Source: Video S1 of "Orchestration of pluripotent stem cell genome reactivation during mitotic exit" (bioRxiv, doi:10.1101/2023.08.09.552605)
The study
The authors build a fluorescent reporter line of mouse embryonic stem cells so that cells can be sorted by their time relative to division without synchronizing drugs, then study transcription, chromatin accessibility and pluripotency transcription factor binding around mitotic exit.

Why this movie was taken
It is part of the basic characterization of the reporter line, and individual cells were tracked in such time-lapse data. The cells are a clonal, unsynchronized, undepleted line (Cdt1-MD) in serum medium with LIF and two inhibitors. Both reporters are driven by constitutive promoters and fused to E3 ligase substrates, so their levels depend on regulated protein degradation: YPet (grey) carries the mitotic destruction domain of cyclin B1; mCherry (red) carries hCdt1(1/100)Cy(-). Single panel, both channels overlaid, 20x, one image every 15 min, 76 frames (about 19 h by frame count; the methods say 16 h). No clock is printed. Scale bar 50 µm.

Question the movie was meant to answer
How do the grey and red signals of individual cells change over time, in particular around cell division?

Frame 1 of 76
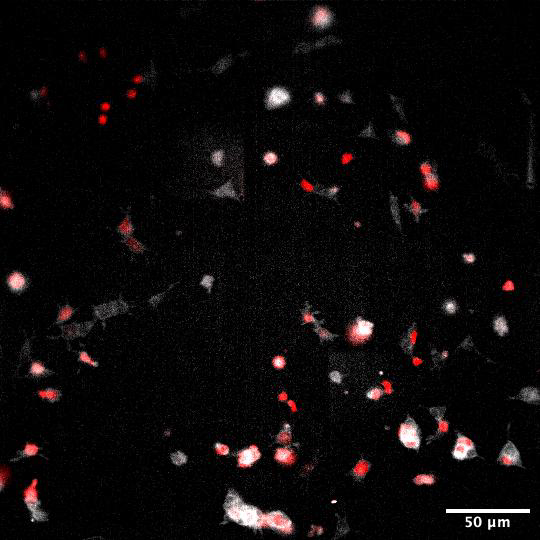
These are mouse embryonic stem cells that report their cell-cycle position through protein destruction. Both reporters are made constantly, so their levels mainly follow the E3 ligases that degrade them. YPet-MD, like cyclin B1, should be targeted by APC/C from anaphase into G1, then accumulate through S and G2. The Cdt1 fragment lacks its Cy motif; in other work this version escapes SCF-Skp2 but is destroyed by CRL4-Cdt2 at replicating DNA, so it falls in S phase and returns in G2. The expected sequence is Cdt1 alone in early G1, YPet alone in S, and both in G2 and early mitosis. The movie tests whether single cells follow it, and how abruptly YPet is lost at division.

The population is asynchronous, with all three combinations present. Some compact nuclei carry Cdt1 with little YPet, several in close pairs that are probably recent sisters, though no division has been seen yet. Other cells have YPet throughout the cell body and almost no Cdt1, consistent with S phase. Bright double-positive cells, several near the lower edge, are candidates for G2 or mitosis. Flat cells with protrusions sit among rounded ones, but rounding could mean mitosis, loose attachment or death. Brightness also varies between cells, so changes within each tracked cell will be more informative.

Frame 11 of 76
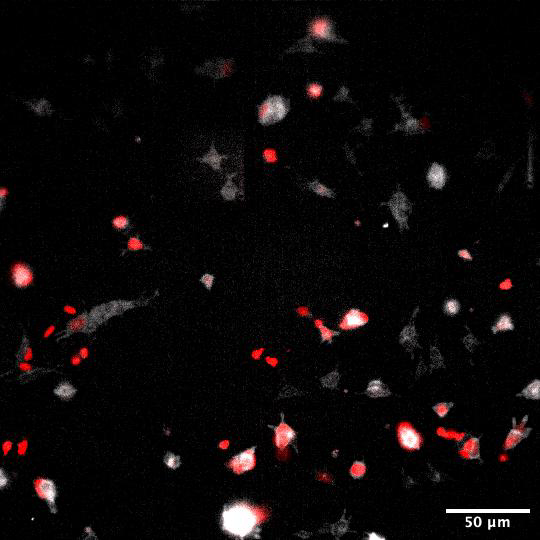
The expected sequence now appears in single cells, with fast YPet loss at division followed by Cdt1 loss. The rounded double-positive cell near the centre, and an elongated one toward the lower right, each became two compact nuclei carrying Cdt1 but almost no YPet within about 30 min. This fits abrupt YPet-MD destruction by APC/C at mitotic exit, which the Cdt1 fragment escapes. Three double-positive cells at the left also gave Cdt1-only pairs.

The lower-right daughters lost Cdt1 about 1–2 h after dividing, then spread with faint YPet. The upper-left group made the same switch, supporting its reading as early G1 cells that have since entered S phase, probably through CRL4-Cdt2 acting at replicating DNA. The central pair still holds Cdt1 after 2 h, so G1 is short but variable.

YPet rebuilds slowly, as expected when constant synthesis is no longer matched by degradation. Cdt1 is returning in some YPet-positive cells, such as an elongated one near the top, probably approaching G2.

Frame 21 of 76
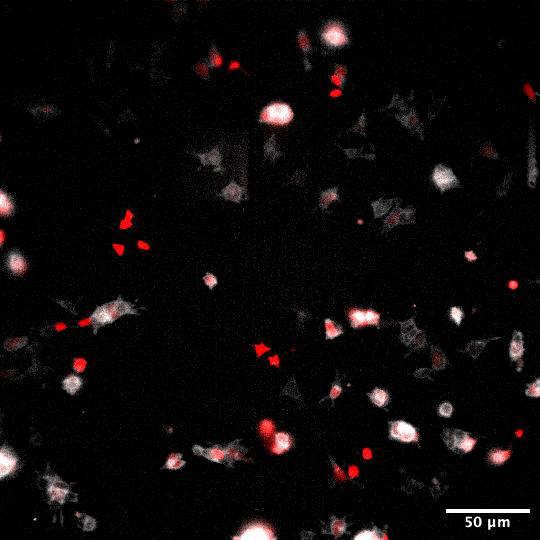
Several cells pass through mitotic exit, G1/S and G2 in these 2.5 h, which places the two degradation steps in time. The rounded double-positive cell near the lower centre split into two round daughters that still held some YPet-MD; 30 min later they were compact and Cdt1-only. APC/C-driven destruction therefore probably runs through anaphase and is complete soon after separation. The two left-hand double-positive cells also divided, giving four Cdt1-only daughters, and two cells near the top did the same.

Cdt1 loss is also fast: the lower-left sisters and a single cell above the centre went from bright to nearly none in under an hour, consistent with CRL4-Cdt2 acting once replication begins. Cdt1 then returns more gradually inside YPet-positive cells, such as a spread cell right of the central pair, suggesting entry to G2.

The central sisters have spread but keep Cdt1 without YPet about 4.5 h after division, so G1 is not short in every cell; delay or arrest is possible.

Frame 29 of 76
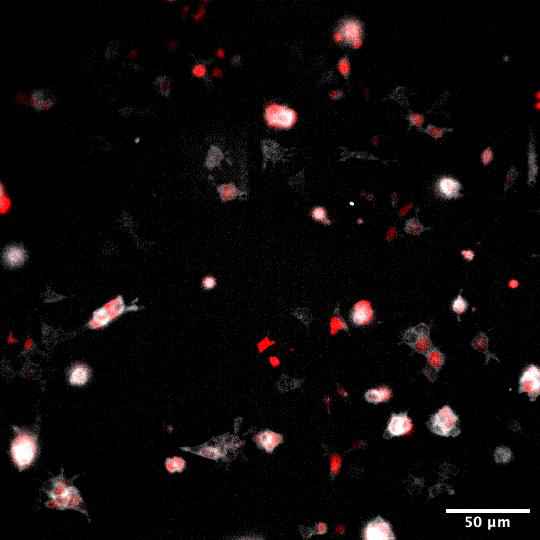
Mitotic exit and S-phase entry again remove the two reporters at different times. The double-positive cell right of the central pair rounded up, then 15 min later appeared as two compact Cdt1-only daughters. That pace fits APC/C-driven destruction of YPet-MD, because cytokinesis alone would dilute both reporters. A spindle-shaped double-positive cell below it also divided into small daughters with little YPet.

The four left-hand daughters from the two earlier divisions kept bright Cdt1, then lost it almost together within about 45 min; faint YPet later appeared in spread cells there. Their G1 lengths were therefore similar, probably reflecting nearby division times and near-simultaneous replication onset, with CRL4-Cdt2 destroying Cdt1. Two compact cells near the lower edge show a similarly fast loss.

By contrast, two touching YPet-positive cells at the right built up nuclear Cdt1 gradually over 2 h, as expected from resumed accumulation near G2.

The central sisters still hold Cdt1 without YPet about 6.5 h after division, strengthening the case for G1 delay or arrest.

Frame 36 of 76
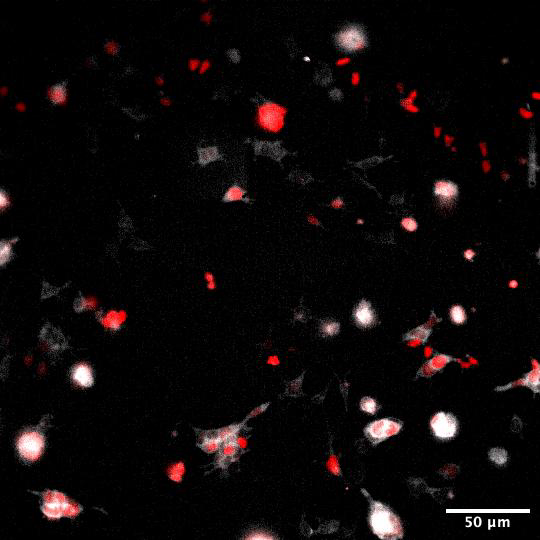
The wave of divisions continues, and it supports the earlier G2 reading. The upper of the two touching YPet-positive cells at the right, which had been building up Cdt1, now gives two compact Cdt1-only daughters, and a neighbouring cell rounds up and does the same within 15 min. Several double-positive cells toward the upper right also become Cdt1-only pairs, and an elongated double-positive clump at the left breaks up into several Cdt1-only cells. A small round cell left of centre splits in a single frame interval. Its daughters keep Cdt1 and begin with about a third of the mother's YPet-MD, which is nearly gone 15 min later, as expected from APC/C acting from anaphase onward.

The central sisters have diverged: one lost Cdt1 over about an hour, roughly 8 h after division, so it probably entered S phase after a long G1. Permanent arrest is therefore unlikely for that cell, although death isn't excluded; its compact sister stays bright.

The large double-positive mass near the top loses most of its YPet over about 45 min and becomes Cdt1-rich, without clear separation. It may be a clump, so staggered mitotic exits could explain the slower loss.

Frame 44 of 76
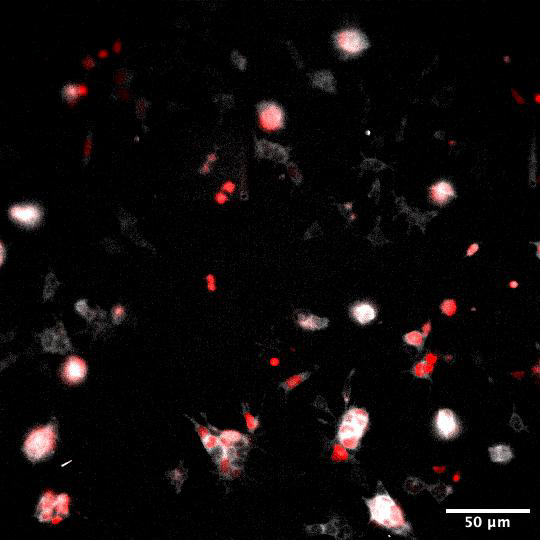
The cycle now repeats around mitosis. Two neighbouring YPet-positive cells above the centre rounded up and then each became a pair in the same 15 min; the Cdt1-bright cell's daughters are already nearly free of YPet-MD. A cell near the lower right with weak Cdt1 brightened for about an hour, rounded up and divided. The lead of Cdt1 over mitosis varies widely: about 1.5 h in that cell and in the dimmer neighbour, but over 5 h in the brighter neighbour and in the lower of the two touching cells at the right, which also divides now. Cdt1 return therefore fits a G2 of variable length more than imminent mitosis, although expression level could shift when it becomes visible.

G1 can be short: a double-positive cell right of centre divided, and its daughters lost Cdt1 within roughly 1–1.5 h, leaving a spread cell with faint YPet. Most upper-right pairs did likewise, probably as CRL4-Cdt2 engaged at replication. Very faint YPet also appears where the first central sister faded, favouring S-phase entry over death.

The compact pair left of centre has barely changed since it split about 3.5 h ago; delayed G1 or declining health could explain this.

In the large mass near the top, YPet more than doubles while Cdt1 falls by more than half, so most of its cells probably left mitosis close together and are now entering S phase.

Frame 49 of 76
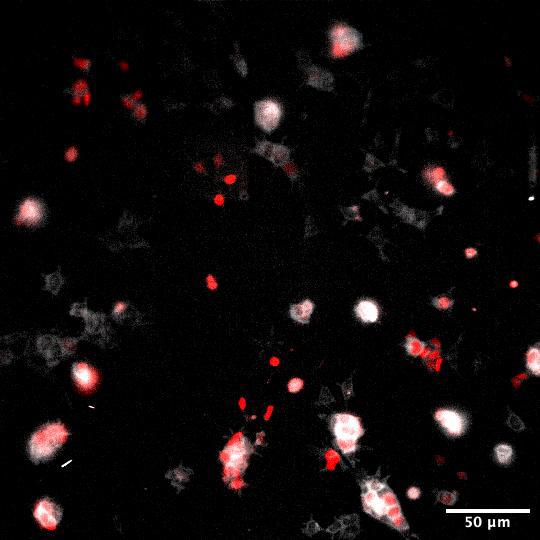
Cells here enter and leave mitosis, and one shows how the reporters' location changes beforehand. Above the lower-centre cluster, a cell with nuclear Cdt1 and YPet-MD in its cell body rounded up, and both signals then filled it. This suggests that the nuclear envelope had broken down and mixed the two. Fifteen minutes later it was two Cdt1-rich daughters, still close together, which then moved apart. YPet thus stayed high in the rounded cell, fell by about two-thirds in one interval and was nearly gone in the next, as expected if APC/C targets it only from anaphase.

The spindle-shaped double-positive cell nearby has now withdrawn its processes and rounded up in the same way, so it is probably in mitosis. A YPet-positive cell near the lower right regained Cdt1 and also rounded, while the Cdt1-only pair beside it faded, consistent with S-phase entry.

The compact pair left of centre remains almost unchanged nearly 5 h after it split. Prolonged G1, arrest or poor health all remain possible.

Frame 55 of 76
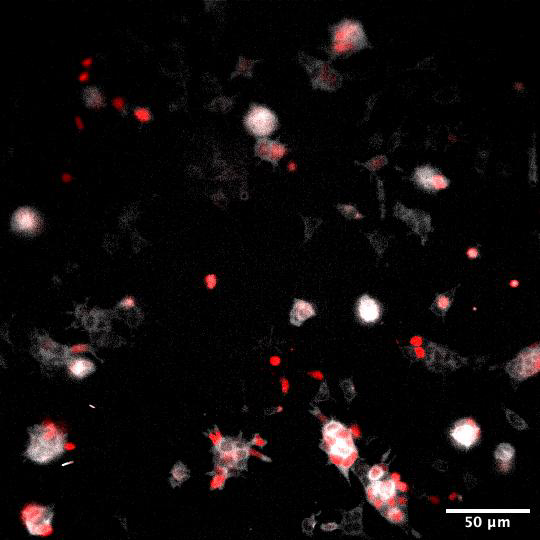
Neighbouring cells show the two degradation switches side by side. Beside the right-hand cluster, a YPet-positive cell with nuclear Cdt1 rounded up until both signals filled it, and 15 min later it was two Cdt1-only daughters. The Cdt1-only cells touching it did the reverse: they lost Cdt1 within about 30 min and then spread with faint YPet. The switches therefore seem to be set by each cell's own cycle phase, not by shared surroundings, with APC/C acting in one and probably CRL4-Cdt2 in the other.

The formerly spindle-shaped cell was indeed mitotic. It pinched into two lobes still holding both reporters, and one interval later they were separate and nearly YPet-free, so YPet-MD clearance finishes around or just after cytokinesis.

Four Cdt1-only cells above the centre, the daughters of the two earlier neighbouring divisions, dimmed nearly together over about 45 min, roughly 2 h after birth. The pair born above the lower-centre cluster lost Cdt1 sooner, within about 1.5 h of division. The compact pair left of centre still holds Cdt1 more than 6 h after splitting, but its YPet is starting to return, so it is no longer unchanged.

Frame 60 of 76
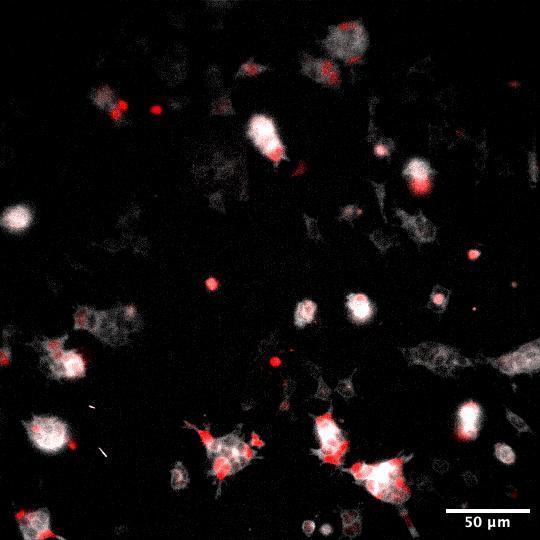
S-phase entry dominates this interval. The sisters born beside the right-hand cluster stay bright in Cdt1 for about 30 min, then lose nearly all of it over the next 30 min and merge into the faint YPet-MD sheet. Their G1 thus lasted about 1.5 h, and the abrupt loss fits CRL4-Cdt2 engaging as replication starts. Two Cdt1-only cells above the lower-centre clusters fade similarly, also about 1.5 h after birth, but the compact round cell beside them, the remaining central sister, does not.

Toward mitosis, a spread YPet-positive cell with nuclear Cdt1 in the upper right has rounded and brightened, consistent with late G2 or early mitosis.

The bright double-positive body at lower right becomes two-lobed yet stays YPet-high for about 45 min. That is too slow for normal mitotic exit, so it is probably a small clump.

The compact pair left of centre keeps Cdt1 while its YPet goes on rising, so it looks paler. It regained YPet without the Cdt1 loss seen in other daughters, as if APC/C had switched off without replication starting. Its two lobes have also merged into one rounded body, so failed cytokinesis, stacking or poor health could contribute.

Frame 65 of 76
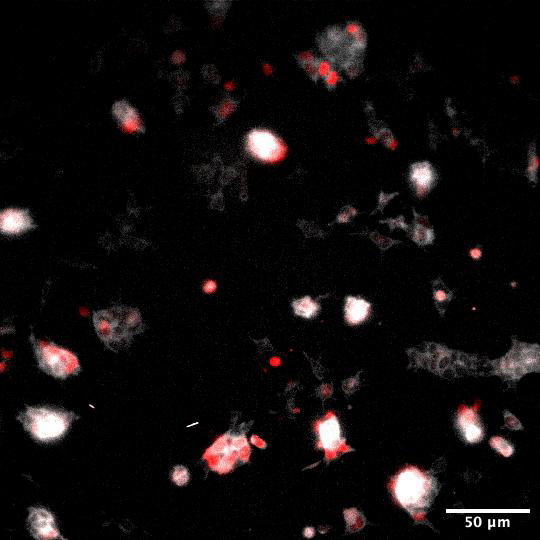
Mitotic exit is clearest in a spread cell near the top. It carries nuclear Cdt1 and YPet-MD in its cell body, rounds up over about 30 min until both signals fill it, and one interval later is two Cdt1-only daughters that move apart. The rounded upper-right cell also became a Cdt1-only pair within about 30 min, confirming it was about to divide or already in mitosis.

G1 cells are meanwhile losing Cdt1: a single Cdt1-only cell at upper left fades to nothing in about 45 min, and another beside the bright central-top clump fades similarly, consistent with CRL4-Cdt2 acting at replication onset. Recovery is slower: a spread cell above the lower-centre clusters gradually regains nuclear Cdt1 with YPet present, probably nearing G2.

The lower-left-of-centre cluster rounds up and several members brighten in Cdt1, though compaction stacks cells and may add signal. The lower-right body sheds two Cdt1-rich lobes while the rest stays YPet-high, supporting a clump. The compact Cdt1-only cell above the clusters is unchanged, so arrest or death looks likelier.

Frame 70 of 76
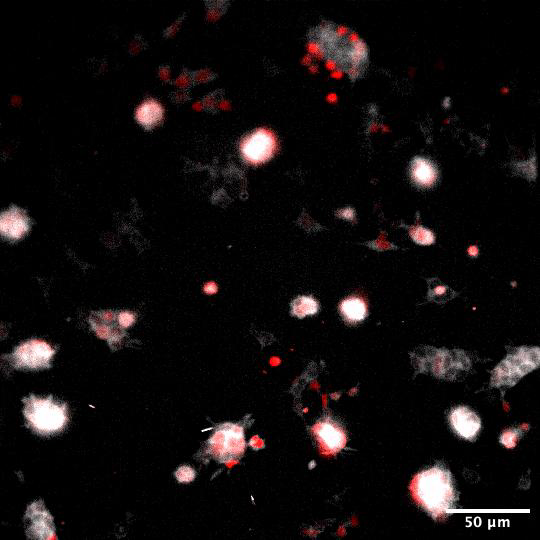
Neighbouring cells complete mitosis one after the other, confirming the earlier reading that they were nearing G2. Above the lower-centre cluster, a cell with nuclear Cdt1 rounds up and becomes two Cdt1-rich daughters within about 30 min. Its neighbour rounds one interval later, stays YPet-high for another, then splits into a pair nearly free of YPet-MD. The offset fits cell-by-cell APC/C activation. A spread cell at upper left divides the same way. Rounded cells at the edge of the uppermost mass, a different clump from the one that lost YPet earlier, give several Cdt1-only daughters while its interior keeps YPet, so that clump contains cells in different phases.

More cells are probably entering mitosis: one in the left cluster and a spread cell right of centre both round up by the last frame, with nuclear Cdt1 giving way to mixed signal.

At G1/S, a Cdt1-only cell near the top fades within about 30 min, and those at the left edge also dim, consistent with CRL4-Cdt2. The compact Cdt1-only cell above the lower-centre clusters again doesn't change, so arrest or death remains likely.

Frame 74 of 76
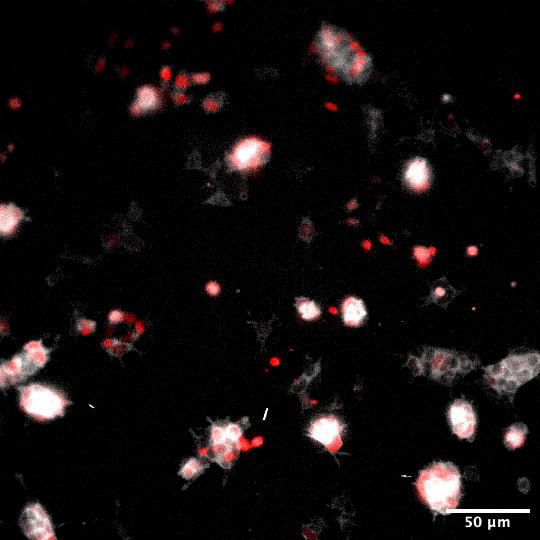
A burst of mitotic exits confirms that the cells read as late G2 or mitotic were about to divide. In the left cluster, small Cdt1-only nuclei appear one after another until they form most of an open ring, while one round cell stays double-positive. The members therefore divided close together but not in unison, probably each activating APC/C separately. Right of centre, a spread cell with nuclear Cdt1 rounds up, and one interval later is two touching Cdt1-rich daughters that then move apart. At upper left, spread cells with faint YPet-MD round and give dim Cdt1-only pairs, so the order holds even at low reporter expression.

The reverse switch continues: a Cdt1-only pair in the upper right stays bright and then loses Cdt1 within about 30 min, leaving spread cells with faint YPet, consistent with S-phase entry. Daughters recently born above the lower-centre clusters also dim, after only about an hour.

The compact Cdt1-only cell there still doesn't change.

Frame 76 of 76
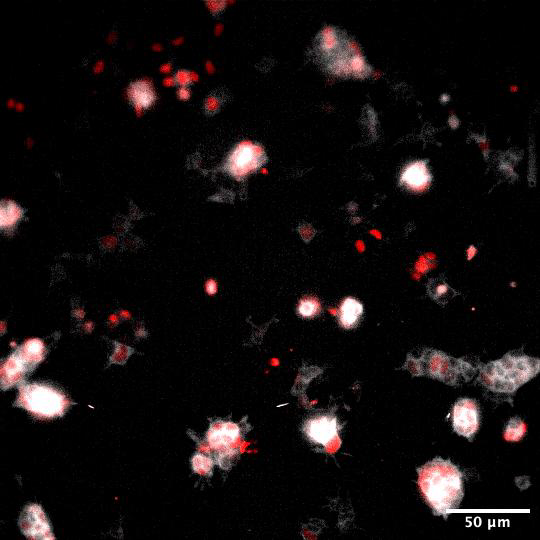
Mitotic exit and S-phase entry run side by side to the end. In the left ring, the remaining double-positive cell loses YPet-MD and becomes two Cdt1-only daughters, while its neighbours go pale, so cells in one cluster are already in different phases. An elongated pale cell in the upper-left group also resolves into Cdt1-only cells, and a dim cell at the left edge becomes a pair. Right of centre, a lobed double-positive cluster turns into several small Cdt1-only bodies, probably through near-simultaneous APC/C-driven YPet-MD destruction.

A bright Cdt1-only cell below the uppermost mass dims in 15 min and is nearly gone by 30, as expected if CRL4-Cdt2 engages when replication begins. The compact cell above the lower-centre clusters remains Cdt1-only; arrest or death is still likely.

Overall, dividing cells lose YPet abruptly around division and Cdt1 later, usually after about 1–2.5 h, whereas both reporters recover more gradually. A few long-lasting Cdt1-only cells are exceptions.

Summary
These mouse stem cells report cell-cycle phase through timed protein destruction. Synthesis is constant, so each reporter falls when its ligase is active and recovers afterward. Over about 19 h by frame count, cells divided asynchronously. Cells carrying nuclear Cdt1 and YPet-MD rounded until both signals filled them, then split. The daughters lost most YPet in the first 15 min and nearly all within 30 min but kept Cdt1, as expected if APC/C destroys YPet-MD from anaphase onward. Most daughters then lost Cdt1 about 1–2.5 h after division, usually over 15–45 min, and spread with faint YPet. This probably marks S-phase entry, when CRL4-Cdt2 destroys the Cdt1 fragment. YPet rebuilt over hours. Nuclear Cdt1 returned gradually in YPet-positive cells, from about 1.5 h to more than 5 h before mitosis, so the double-positive, G2-like stage varies widely in length. The right-hand cluster shows much of one cycle: Cdt1-rich at frame 49, a YPet-positive sheet at 65, and with some nuclear Cdt1 again by 76. Scattered cells increasingly formed multicellular clumps, and a few small cells kept Cdt1 much longer.

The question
Around division, YPet falls abruptly while Cdt1 persists. Cdt1 then falls later, YPet recovers slowly, and Cdt1 rejoins it before the next mitosis. The movie answers this clearly for the order of changes, but only partly for their exact timing. The best evidence is the divisions leading up to frames 11, 36, 49, 55 and 65, and the left-hand cluster up to 74; Cdt1 loss is clearest approaching 29, 55 and 60. One image per 15 min cannot resolve the course of YPet destruction, and some newly split cells still held YPet before clearing it in the next interval. No DNA or replication marker confirms anaphase or S phase. Bright overlapping clumps cannot be followed cell by cell, and the display is saturated in many of them.

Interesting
1. One central daughter stayed compact, immobile and Cdt1-only for about 18 h, while its sister lost Cdt1 roughly 8 h after division and gave way to faint YPet. This could mean quiescence-like arrest, damage or death. A compact pair left of centre behaved differently: from about 5–6 h after splitting it regained YPet without losing Cdt1, while its two lobes merged into one body. APC/C may have switched off there without replication, or cytokinesis may have failed. The persistence is clear, its causes uncertain. Viability, p53/p21 and EdU labelling would separate these.

2. Related or neighbouring daughters often lost Cdt1 nearly together, as in the four left-hand cells by frame 29 and the four above the centre by 55. Both groups took about 2–2.5 h from division, against 1–1.5 h in several other families. G1 length may be inherited from mothers, or similar birth times may suffice. Confidence is moderate. Lineage tracking could compare sisters, cousins and unrelated neighbours born together.

3. Clumps differ in how they cycle. Several large, bright bodies remain YPet-high for hours, including the one right of centre from frame 29 to 76, although some yield Cdt1-only cells at their edges. They probably mix phases, but stalled mitosis or altered proliferation inside is possible. By contrast, one mass near the top lost most YPet within about 45 min after frame 32, then lost Cdt1 as YPet returned by 49, suggesting that its cells cycled nearly together. Confidence is low to moderate; confocal imaging with a DNA marker and phospho-H3 staining would test this.

